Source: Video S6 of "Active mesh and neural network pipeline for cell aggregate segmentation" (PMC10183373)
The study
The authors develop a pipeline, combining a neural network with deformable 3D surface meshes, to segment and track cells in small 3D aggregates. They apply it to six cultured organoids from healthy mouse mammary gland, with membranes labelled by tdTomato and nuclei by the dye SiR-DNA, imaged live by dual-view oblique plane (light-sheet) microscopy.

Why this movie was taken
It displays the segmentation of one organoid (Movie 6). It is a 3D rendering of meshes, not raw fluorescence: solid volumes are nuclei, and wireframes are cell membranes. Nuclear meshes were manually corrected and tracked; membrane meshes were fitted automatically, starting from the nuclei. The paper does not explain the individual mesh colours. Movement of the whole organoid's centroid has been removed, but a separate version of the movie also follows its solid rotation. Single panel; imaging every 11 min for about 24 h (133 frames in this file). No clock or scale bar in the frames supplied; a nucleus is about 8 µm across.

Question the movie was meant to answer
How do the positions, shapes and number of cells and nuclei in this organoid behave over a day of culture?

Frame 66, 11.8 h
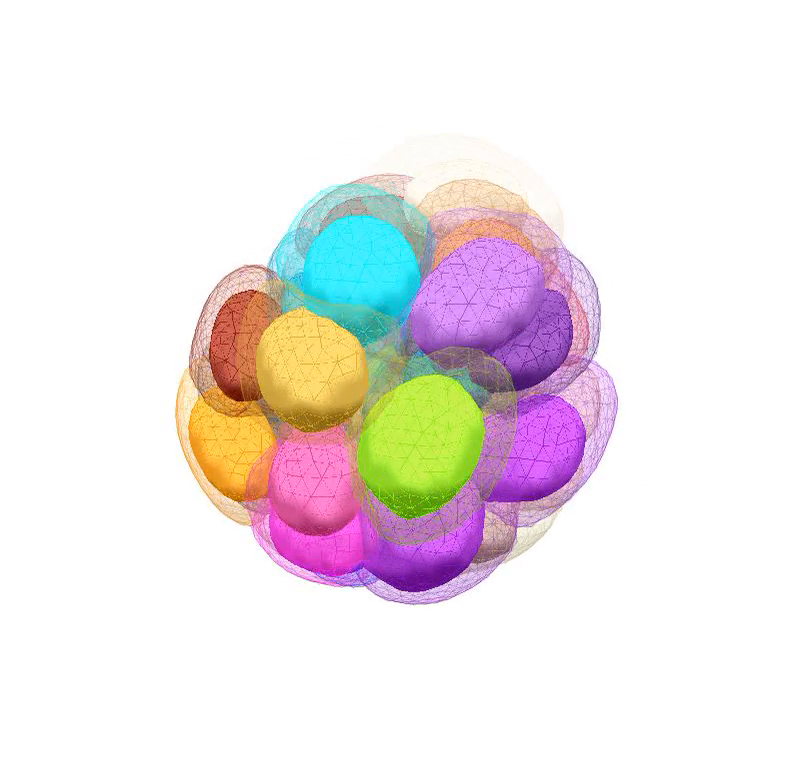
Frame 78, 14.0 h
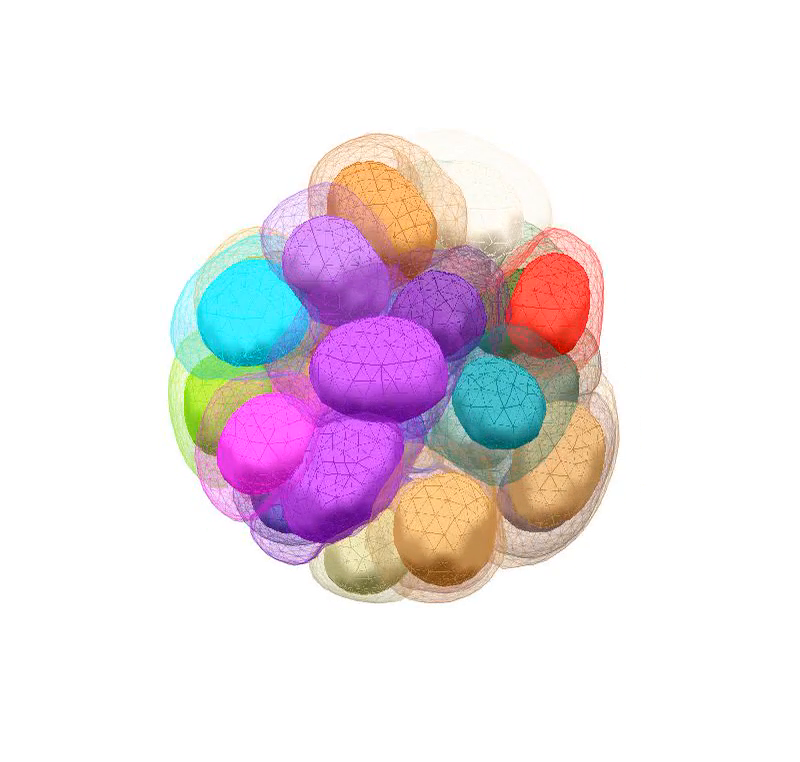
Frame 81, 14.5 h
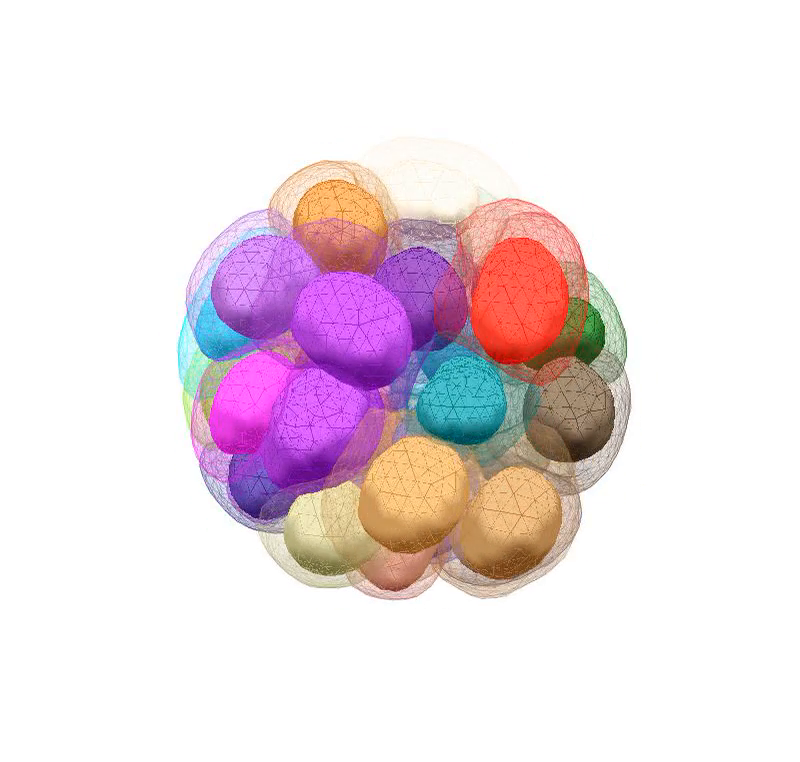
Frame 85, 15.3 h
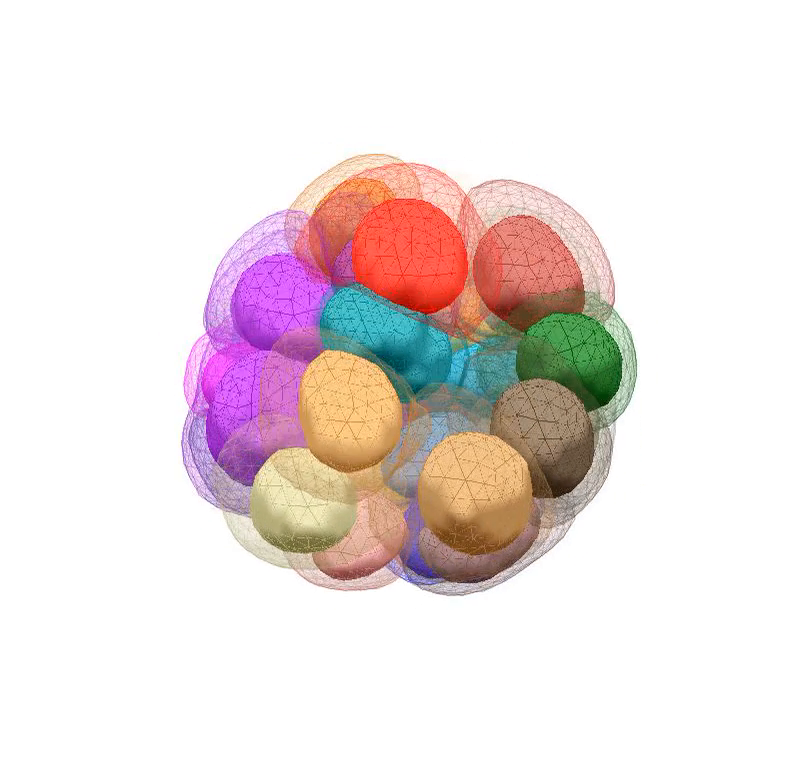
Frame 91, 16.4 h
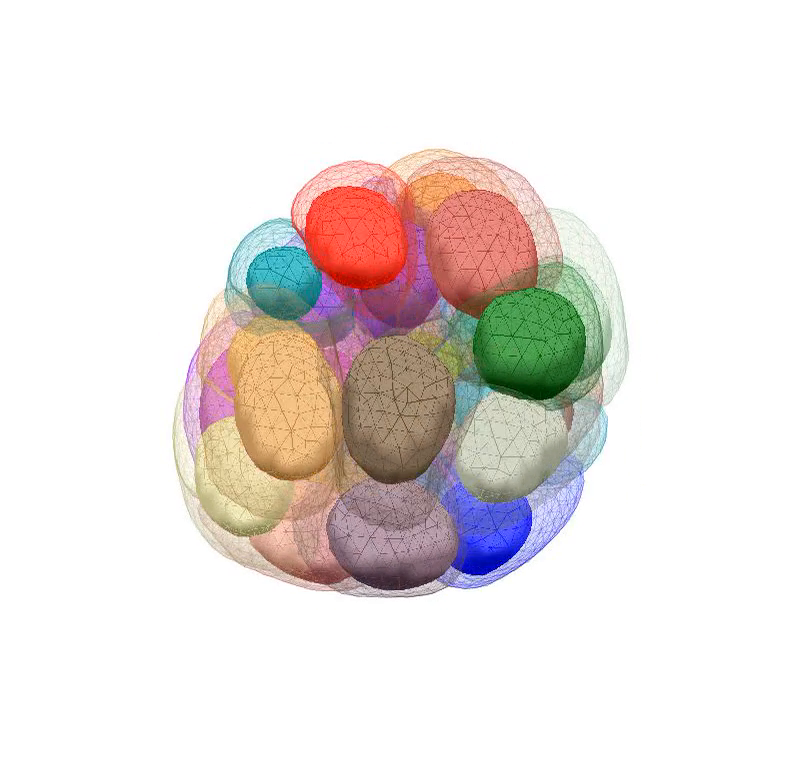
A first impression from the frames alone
Over about one turn, cells overtake one another: yellow falls from the front of its group to behind cyan and lime. Seen: at 10.2-10.9 h yellow leads in the direction of travel, followed by cyan, lavender and then lime. From 11.6 to 12.9 h lime draws level below yellow, and by 13.6 h cyan largely covers yellow. When the group returns at 19.6-20.5 h, the order is cyan, lime, yellow, lavender. A rigid body cannot reorder cells around its axis, so this is stronger evidence than projected distances at single times, although the axis has tilted. Inference: yellow slowed or dipped beneath neighbours where rotation carries cells less far, then resurfaced further back. Similar mesh colours leave some doubt about identity.

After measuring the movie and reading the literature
Cells swap order while a mammary organoid rotates
In one rotating mouse mammary organoid, three tracked neighbouring cells return after about one turn in a different order, so the organoid does not turn as a solid ball.

What could not be tested comes first: no 3D tracks are supplied and far-side nuclei are hidden, so azimuth about the moving axis was not measured, and the moment when yellow drops behind cyan and lime is never seen. Yellow is still ahead of lime at frame 74.

The reordering itself is real in this one organoid. The coloured meshes are the same on both passes, and cell number is constant. I asked a question that axis tilt cannot affect: which of yellow, cyan and lime lies between the other two? It is yellow in 4 of 4 frames late in the first pass and lime in 3 of 3 on return, for every sphere radius and centre tried. Without fitting a sphere, cyan-lime distances exclude rigid rotation in 9 of 9 frame pairs across the passes; yellow-cyan and yellow-lime do not (0 of 18). Earlier, within view, lime closes on yellow from 82 to 30 degrees between frames 60 and 72. Among the four colour-checked cells, one of six pairs clearly breaks rigidity in the first pass, one marginally, and four do not. Sliding is therefore local, not wholesale.

The first reader's cause is only partly supported. Relative motion is shown. A dip is not: yellow is near the outline when it leaves and returns, and the paper's Fig 6, which resembles about frame 91, shows a yellow-outlined cell at the outer edge beside lime and cyan on raw fluorescence. Whether yellow slowed or its neighbours sped up is undecided; rigid-fit residuals point to no single mover.

Other organoids give supportive but weaker evidence. Rigidity fails for 2 of 3 pairs in Movie 1, and in Movie 4 for 1 of 3 pairs in one view and 3 of 12 in the other; most pairs pass, colours were not verified there, and a sparser test found 0 of 2. Movies 2, 3 and 5 were not examined.

The paper reports speeds and counts and displays the motion in its videos, but I found no description of neighbour exchange. The nearest paper I opened tracks larger rotating mammary spheroids and already establishes non-rigid tangential surface flow without significant exchange with the core. What remains new is a small example with identified cells and constant cell number. The cause, whether individual motility, shear between latitudes or a travelling velocity wave, is untested.

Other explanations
1) Yellow dips below its neighbours and resurfaces (first reader): about 0.07. It is peripheral on leaving, on return, and apparently in Fig 6; a brief dip at other hidden times is untested. 'Yellow slowed' is not excluded.
2) Rigid rotation with axis tilt: below 0.03. Axis tilt cannot change inter-nuclear distances; cyan-lime excludes it in 9 of 9 frame pairs.
3) Identity error: about 0.05. Colours match, but the trio is hidden from about frame 79 to 97 and a far-side track swap could alter the return order. It cannot explain the yellow-lime approach seen continuously at frames 58-72.
4) Latitude shear or a travelling velocity wave as the cause: about 0.4 together; not separated.
5) Mesh overlay or perspective bias: cannot produce changes of tens of degrees; position jitter 4-7 px.

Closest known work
Nearest, opened: PMC10039078. Rotating mammary cell spheroids of about 100 cells tracked in 3D, with tangential velocities around the global rotation, faster cells on one side, cells diverting towards the poles, and no significant surface-core exchange. Same: rotation with non-rigid surface flow. Different: it reports velocity fields and waves in larger spheroids; here named cells in an organoid of about 29 cells change order with cell number constant. That small worked example is all that is left as new.
Opened in passages: PMC10903482, persistently rotating alveoli in human mammary organoids; the passages read do not describe neighbour exchange in rotation.
Not opened: PMC4686989 (abstract), model of coherent rotation under confinement.

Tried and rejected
Not run: azimuth and radius about a fitted moving axis, the first reader's proposed test, because far-side nuclei are hidden and no tracks are supplied. Handedness of triples: near collinear and sign not stable. Leave-one-out rigid fits: residuals 2-38 deg, no noise floor, do not single out lime or yellow. Frame 74 yellow centroid (86 px separation, 310 px bound) dropped from the headline because only a fragment of yellow was visible. Pair test including magenta and pink: not counted, their identity was not colour-checked. Segmentation by Felzenszwalb failed or lost cells. First all-pair test gave no output; first Movie 4 retry found 0 of 2. Withdrawn: 'neighbour changes are general' and '3 of 3 views by eye'.

